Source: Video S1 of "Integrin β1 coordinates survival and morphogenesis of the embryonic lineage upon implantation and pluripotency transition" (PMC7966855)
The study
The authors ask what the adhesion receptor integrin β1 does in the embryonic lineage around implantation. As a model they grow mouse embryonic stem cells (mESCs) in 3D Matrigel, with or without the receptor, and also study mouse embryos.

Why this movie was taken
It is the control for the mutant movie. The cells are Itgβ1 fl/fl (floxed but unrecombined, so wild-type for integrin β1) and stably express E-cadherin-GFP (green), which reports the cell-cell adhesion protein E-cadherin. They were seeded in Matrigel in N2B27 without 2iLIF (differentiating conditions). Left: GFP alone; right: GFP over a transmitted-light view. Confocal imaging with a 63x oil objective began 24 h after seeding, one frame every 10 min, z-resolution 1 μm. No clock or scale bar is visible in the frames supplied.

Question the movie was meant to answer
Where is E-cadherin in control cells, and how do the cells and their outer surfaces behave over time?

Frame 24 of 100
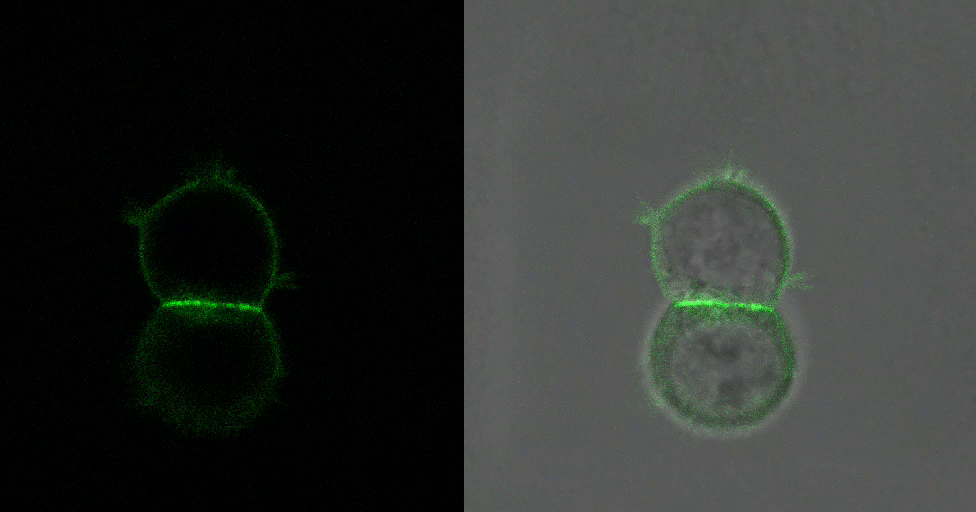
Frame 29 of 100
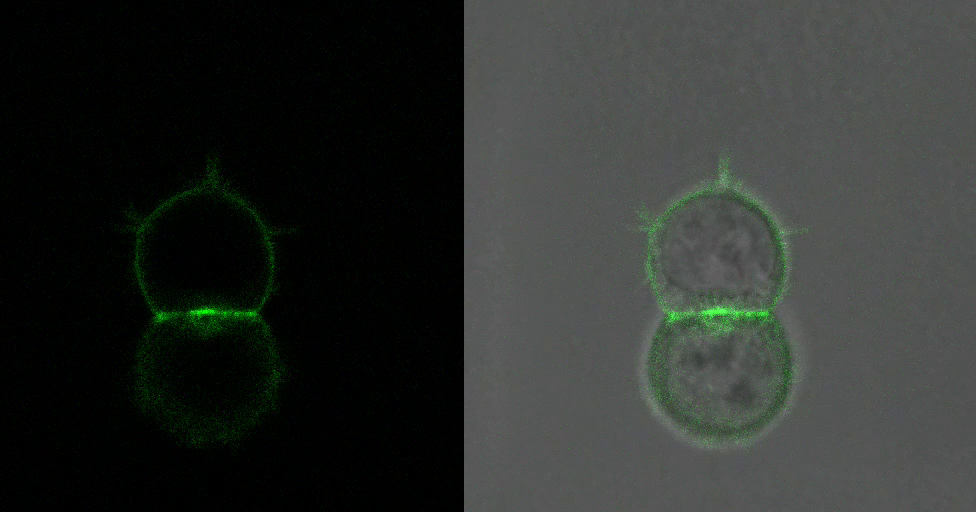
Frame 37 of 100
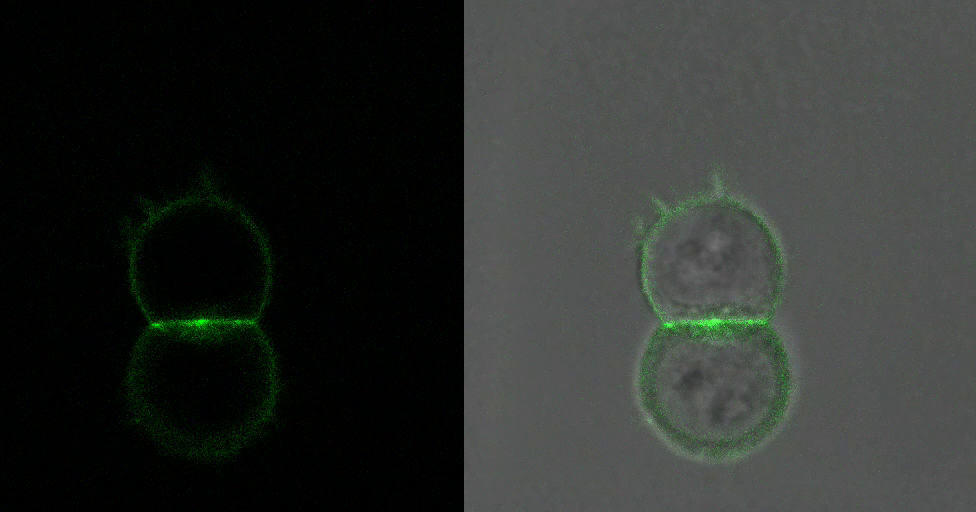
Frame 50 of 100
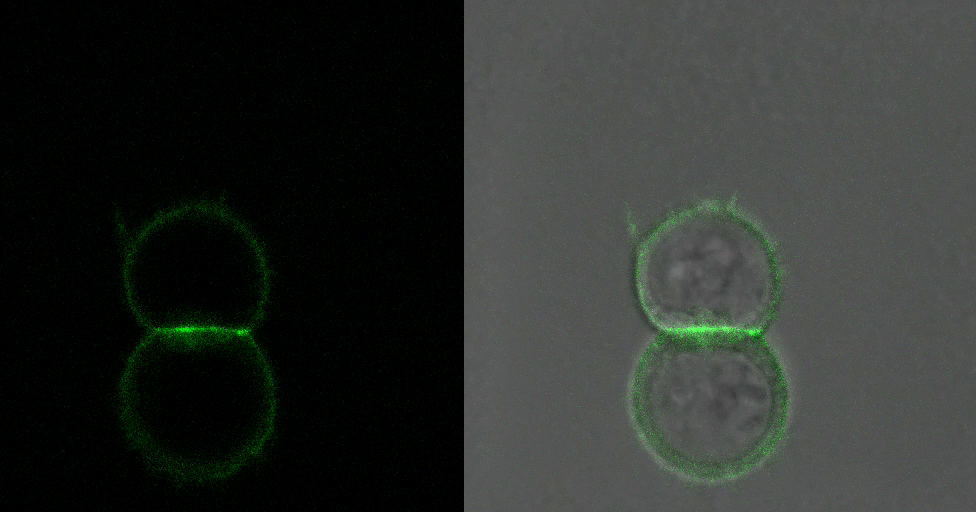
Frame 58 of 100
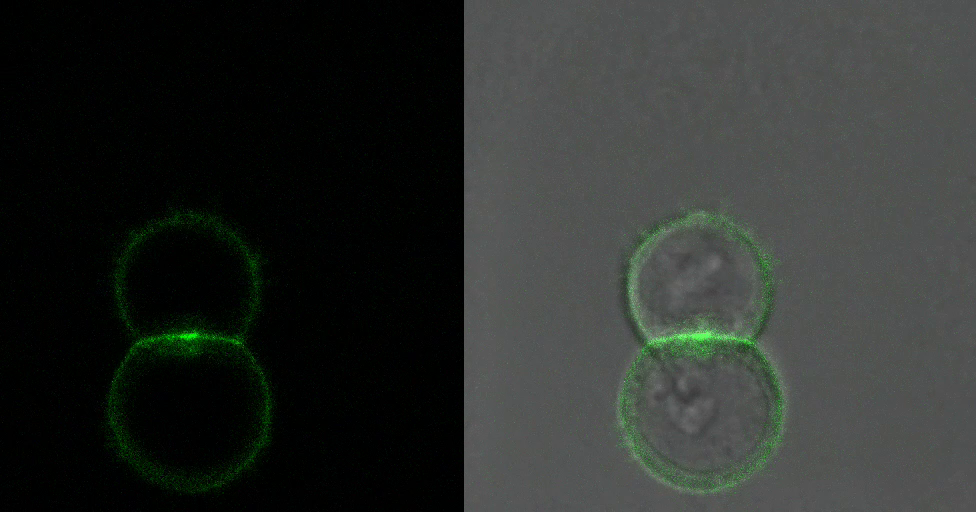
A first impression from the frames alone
E-cadherin favours the centre of a two-cell contact for hours before any division or lumen. Seen: the brightest E-cadherin is uneven or near the contact ends in early frames. It then stays in a short, shifting patch within the middle third of the contact while contact width barely changes. Known: E-cadherin in many cell doublets tends to accumulate at the contact rim, where actomyosin pulls on it. PAR-3 has been reported at the centre of similar ES cell doublets (PMC9753465), with E-cadherin along the whole contact. Inference: the centre may become a privileged adhesion or trafficking site before a rosette exists, possibly an early step in marking the future apical site. A curved or tilted contact cut by one optical plane could mimic this.

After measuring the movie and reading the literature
E-cadherin gathers mid-contact in one cell pair
In one pair of mouse stem cells, the adhesion protein E-cadherin was brightest in the middle of the shared contact for about six hours, beside an E-cadherin cloud inside both cells, and evened out within one 10-minute frame as one cell entered division.

What cannot be tested comes first. This is one wild-type doublet in one displayed plane, with no neutral membrane dye, no apical marker and no perturbation. Whether the bright spot marks the future apical site is untested.

What is seen holds up. Two mouse ES cells share a contact whose middle becomes its brightest part. After subtracting cytoplasmic haze, the middle third compares with the outer thirds as 1.10 in frames 1-12, 0.83 in 13-24, then 1.34, 1.54 and 1.53 through frame 59. The peak is in the middle third in 33 of 35 frames from 25 to 59, and a shift test puts this outside chance. It flickers: five of those frames show little or no excess.

Simulated uniform discs, offset or blurred, reach at most 1.125, and tilted ones at most 1.04. The contact is most curved when the peak has gone. Optics therefore do not explain the peak alone. They may explain its start, because the doublet drifts into focus all through the movie. Folded membrane or vesicles under the contact remain open.

An E-cadherin cloud sits in both cells against the contact centre, centred before the contact is. The paper's fixed cells show a similar cloud, with central Golgi, centrosomes, PAR3 and p-myosin. Trafficking from there is plausible, yet patch and cloud do not track each other frame by frame.

At one mitotic entry (frames 59 to 60) the ratio falls from 1.71 to 0.99, the middle dimming while the outer parts brighten. But haze fell in the upper, non-dividing cell too, and two of five later frames keep a small excess. Rounding or a slight plane change could account for it.

In the mutant movie the peak is central in 29 of 31 late frames but outside the middle third in 7 of 7 sampled early frames. So integrin β1 is not strictly required in that colony, and a central peak is not a constant feature of these contacts.

The source paper says only that E-cadherin is enriched at the interface, and its fixed panels show no obvious central peak. The nearest study, PMC9753465, found E-cadherin less mobile at the centre but equal in level, in division-blocked pairs at about 24 h. Frames 1-12 agree; the later peak does not. In implanting embryos E-cadherin is known at the apical site.

Verdict: a real central brightness in 1 of 1 wild-type doublet, an earlier live case of known centre-directed polarity. Cause and purpose are unknown; the change at mitosis is one event.

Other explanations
1. Sectioning or tilt of a uniform contact: about 10% for the peak, about 50% for its apparent start. For: focus and width change together. Against: simulated uniform discs give at most 1.125 for any blur or offset tried and at most 1.04 when tilted 0-60 degrees, against about 1.5 seen.
2. Curvature: about 5%. Against: the contact is most curved in frames 60-64 (sagitta 12.3 px v 2.5-4.0) when the peak is gone; ratio v curvature rho -0.07.
3. Folded membrane, or vesicles just beneath the contact, rather than more E-cadherin per area: about 25-30%. For: the cloud touches the contact; no membrane dye. Against: haze and ridge dissociate in frames 13-24.
4. Central actomyosin gathers E-cadherin: about 25%, overlaps with the main reading. For: central p-myosin in Fig. 3A. Untested here.
5. Loss at frame 60 caused by mitotic rounding, bowing or a small plane change rather than Golgi dispersal: about 55%. For: bowing and haze fall in both cells. Against: no jump in whole-frame difference or sharpness.

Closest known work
Nearest, opened: PMC9753465 (EMBO J 2022; passages). Same: mESC doublets in Matrigel; a stable E-cadherin-eGFP line credited to Molè 2021; PAR-3, ZO-1, Golgi and centrosomes at the contact centre; Nectin-2 slightly central; E-cadherin less mobile at the centre. Differs: it reports equal E-cadherin level at centre and sides (about 24 h; legends name division-blocked doublets). Left as new: a centre-weighted level about 28-34 h after seeding in one cycling doublet, and its flattening at one mitotic entry.
PMC3991392 (opened): E-cadherin and F-actin at the apical site of wedge-shaped cells in implanting embryos; same direction, later and multicellular.
PMC7966855 (source, opened): central actomyosin and polarity proteins, not E-cadherin level.
PMC8637150 and PMC7132200, abstracts only, leads: Par3 near the centre of hepatocyte contacts; E-cadherin downregulated in mitotic rounding in Drosophila epithelium.

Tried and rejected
- Clipping and repeated frames: no zero-difference frames.
- Haze bleeding into the ridge: subtracted, ratio essentially unchanged.
- Two wrong contact widths in the first trace (frames 29, 43): fixed in a check.
- Uniform disc, tilt and curvature: rejected as sole causes.
- Tight patch-cloud coupling: not supported.
- Four-cell-stage contact in the wild type, frames 80-97: my trace missed the inner end (inner signal near background), so those numbers are not used.
- Second (upper-cell) mitosis: not measured; by then the contact is split by two daughters.
- Searches found no closer report. The first reader's rim-accumulation premise was not verified in an opened paper.

